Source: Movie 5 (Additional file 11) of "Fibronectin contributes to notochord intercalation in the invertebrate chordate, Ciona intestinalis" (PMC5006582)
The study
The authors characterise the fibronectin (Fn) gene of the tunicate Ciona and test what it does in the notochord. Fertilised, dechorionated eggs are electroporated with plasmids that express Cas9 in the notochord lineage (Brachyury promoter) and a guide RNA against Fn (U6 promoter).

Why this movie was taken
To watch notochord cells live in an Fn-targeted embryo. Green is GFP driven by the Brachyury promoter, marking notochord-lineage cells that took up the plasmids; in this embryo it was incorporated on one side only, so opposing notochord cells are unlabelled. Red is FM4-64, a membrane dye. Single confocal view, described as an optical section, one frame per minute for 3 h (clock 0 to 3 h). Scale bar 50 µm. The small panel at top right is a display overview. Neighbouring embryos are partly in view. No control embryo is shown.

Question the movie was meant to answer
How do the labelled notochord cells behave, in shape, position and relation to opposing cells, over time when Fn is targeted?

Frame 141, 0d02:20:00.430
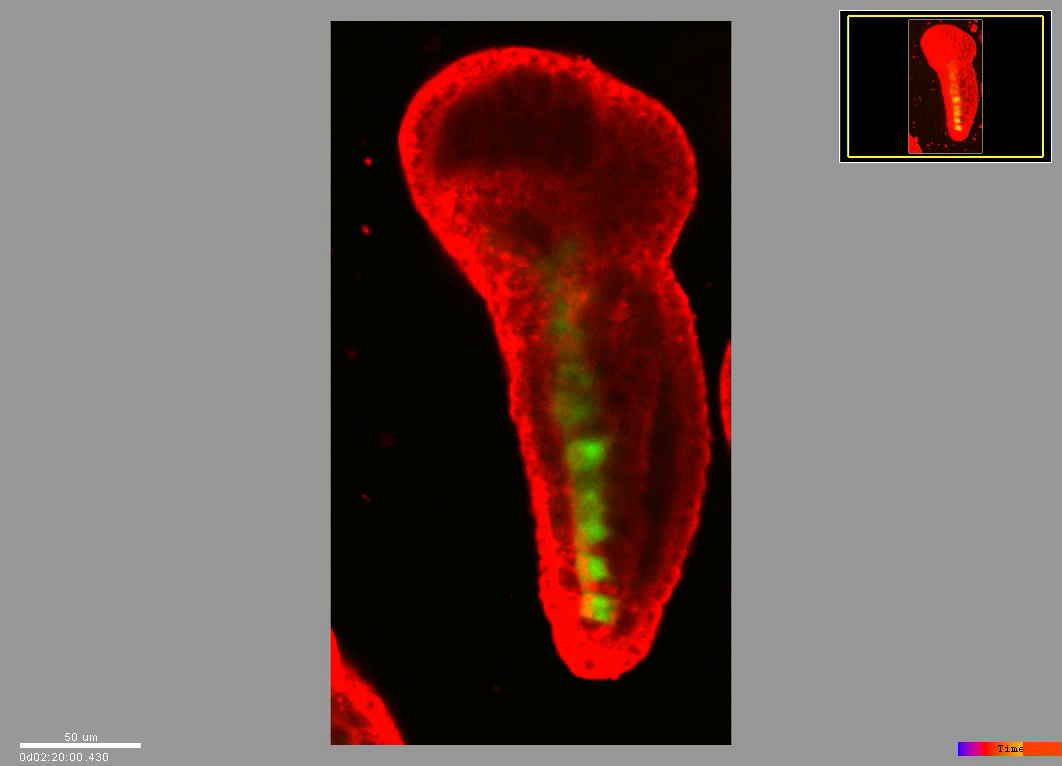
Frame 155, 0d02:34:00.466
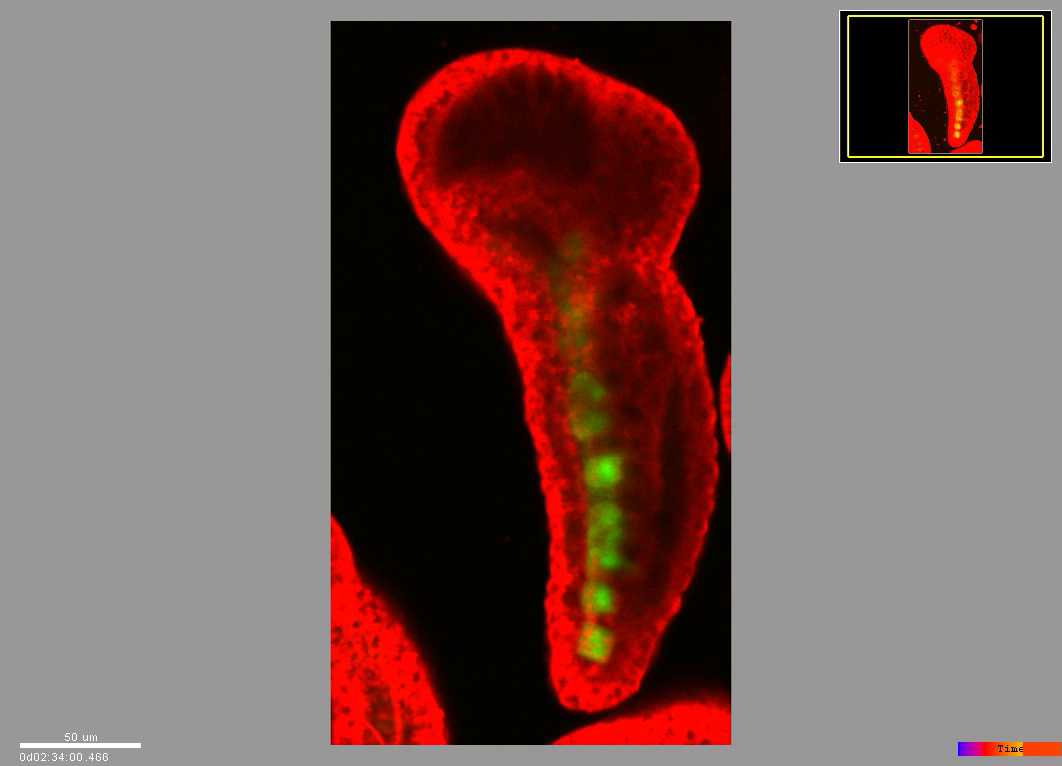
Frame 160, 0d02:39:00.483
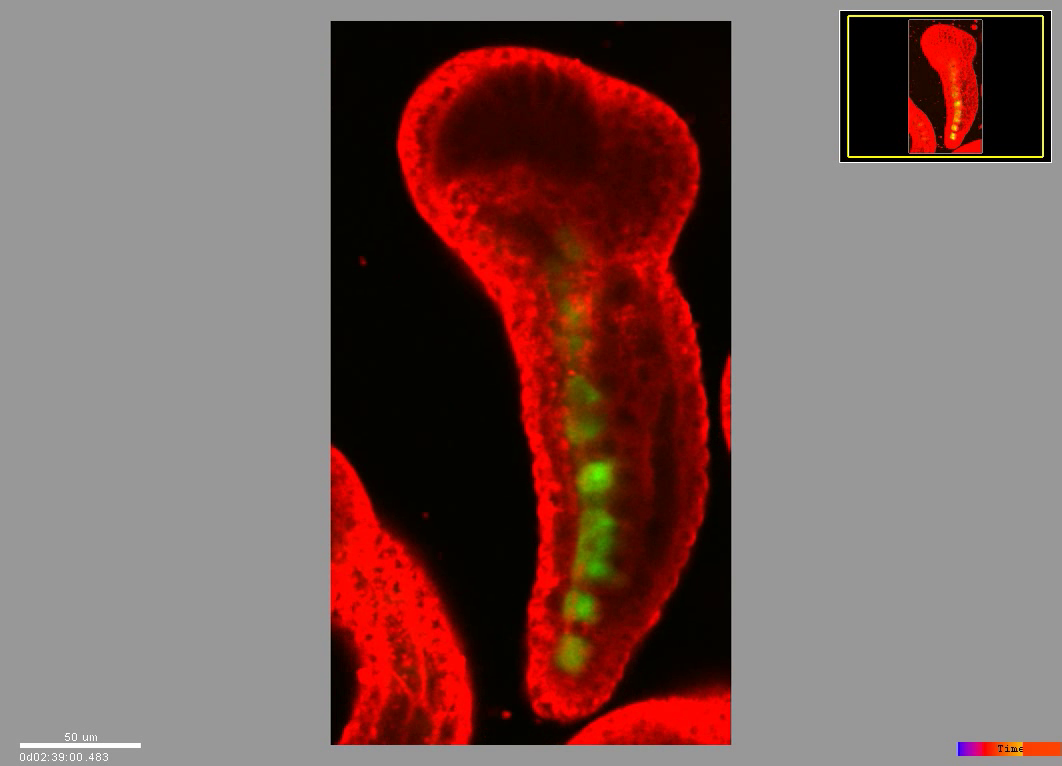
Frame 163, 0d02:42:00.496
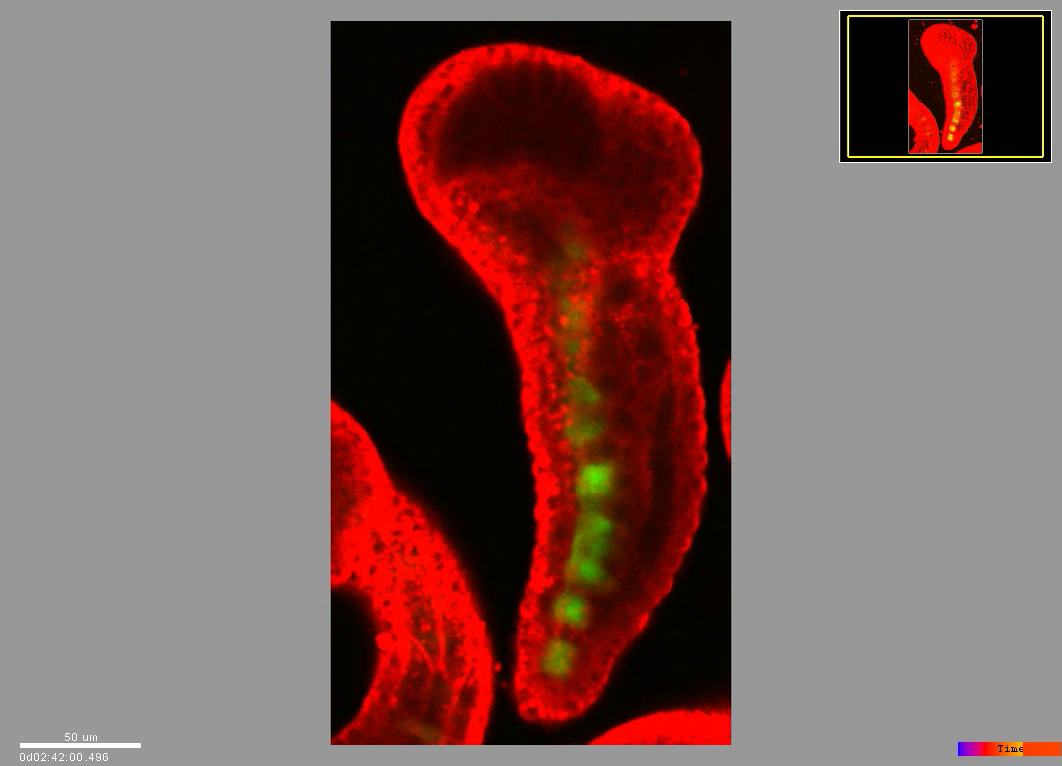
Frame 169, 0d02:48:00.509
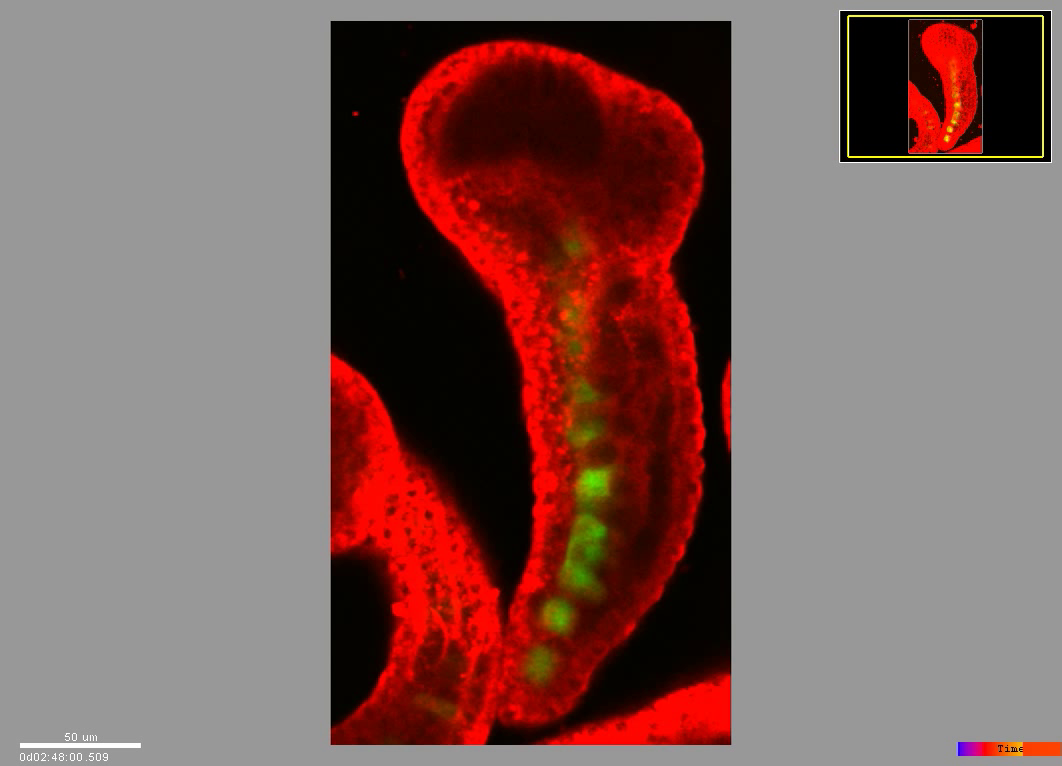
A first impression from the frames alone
Intercalation is patchy: rear cells separate and sit near the tail centre while the adjacent pair stays joined on its own side. Seen: the two rearmost cells become isolated squarish bodies near the middle of the tail tip with a GFP-negative gap between them. The pair just ahead remains linked by GFP to the end, its centres moving apart only slightly, and its midline corner makes no clear advance. Known: the rear notochord has a secondary lineage origin, and posterior cells often intercalate in prickle mutants (as cited in my notes). Inference: cells may need Fn to different degrees, receive different amounts of plasmid or editing, or be helped by the narrow tail tip. A uniform delay would not predict a stalled pair beside separated cells.

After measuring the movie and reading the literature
Tail-tip notochord cells separate; next pair stays joined
In one sea-squirt embryo with fibronectin targeted, the two labelled notochord cells at the tail tip come apart while the pair ahead stays touching but widens towards the other side; the source paper already reports that rear cells are often spared.

What could not be tested comes first. There is no control movie, no lineage marker and no measure of editing in each cell. The cause of any unevenness is therefore open, and this is one embryo with four labelled bodies.

In a normal Ciona embryo, 40 notochord cells from both sides slide into single file. Here one side is labelled, so a dark gap between green cells suggests, but does not prove, an unlabelled partner. The first reader saw gaps around the two rear cells and none inside the pair ahead. That is real: both rear gaps are deep and the pair's is shallow, in both renderings of the embryo. By the end, gap GFP is 0.13-0.24 of the dimmer neighbour at the rear and 0.71-0.75 inside the pair.

Two parts do not hold. The rear cells did not separate at frame 141; in the green-only companion file their gap deepens from about frame 130, and the crisp view at 141 follows a refocus. Nor is the pair motionless. Its rear member widens towards the opposing side, by 8.5-13 px in the main movie and 5-8.5 px in the companion at low thresholds, seen as a wedge. The evidence is limited: at high thresholds its reach hardly changes, and the pair's gap deepens reliably only in the main movie. So 'still joined' is firm, 'stalled' is unsupported, and 'opening' is weak. A uniform delay of a normally rear-first process cannot be excluded.

The pattern repeats in one of two other suitable live embryos (MOESM9); MOESM10 shows the reverse. The RNAi supplement's severe example shows no obvious rear sparing.

The source paper already reports the main point: worse defects in anterior medial regions, rear cells often fully intercalated, and secondary lineage or tail taper as explanations. It also invokes incomplete CRISPR penetrance. The prickle comparison is untested; the paper I read on aimless mutants shows no rear bias in the passages seen.

One small by-product remains. The authors infer that medial protrusions retract between 2:17 and 2:27. In the companion file, three of four bodies lose reach across a single one-minute step that coincides with the refocus. Part of that loss may be a change of view. Against this, one body keeps shrinking afterwards, as true retraction would. The original z-stacks would decide.

Verdict: partly confirmed, ordinary, already in the source paper.

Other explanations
1. Normal rear-first or patchy timing, perhaps delayed overall. FOR: rear gaps open before the pair and p3 widens later. AGAINST: no measurement; needs a control movie, which is absent. 23%.
2. Chance mosaicism: p3 and p4 simply have no unlabelled partner between them. FOR: one-sided labelling, different pattern in MOESM10. AGAINST: p3 is a wedge, p3 and p4 not disc-like. 18%.
3. Section or focus artefact alone. FOR: the refocus at 140/141 exaggerates the gaps. AGAINST: same order and gradual onset in MOESM12. 4%.

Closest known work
Nearest: PMC5006582 itself (opened). Same: this embryo, rear sparing, the two explanations. Left over: only the late widening of p3 and the coincidence of protrusion loss with a view change, both in one embryo.
PMC4417934 (opened): intercalation defects in the prickle mutant aimless, with some cells intercalated; passages read show no rear bias.
PMC7661463 (opened): polarity review; no Fn rear sparing in passages read.
PMC2966392 (opened): Eph4/Dishevelled disruption; no rear-front comparison in passages read.
Jiang et al. 2005 was not reached, so the prickle comparison is untested.

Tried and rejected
Narrow profiles split r1 into two peaks; wide profiles used instead. Half-maximum widths miss the thin wedge, so five thresholds were compared. Tail-width normalisation worked only for the rear bodies. Whole-column reach was insensitive (noise about 3 px). 'Pair opens steadily' was dropped because MOESM12 does not support it. Microns avoided: scale bars measure 121 and 108 px although the image fields are similar. Neighbouring embryos with spaced GFP bodies were not used as controls: treatment not stated.

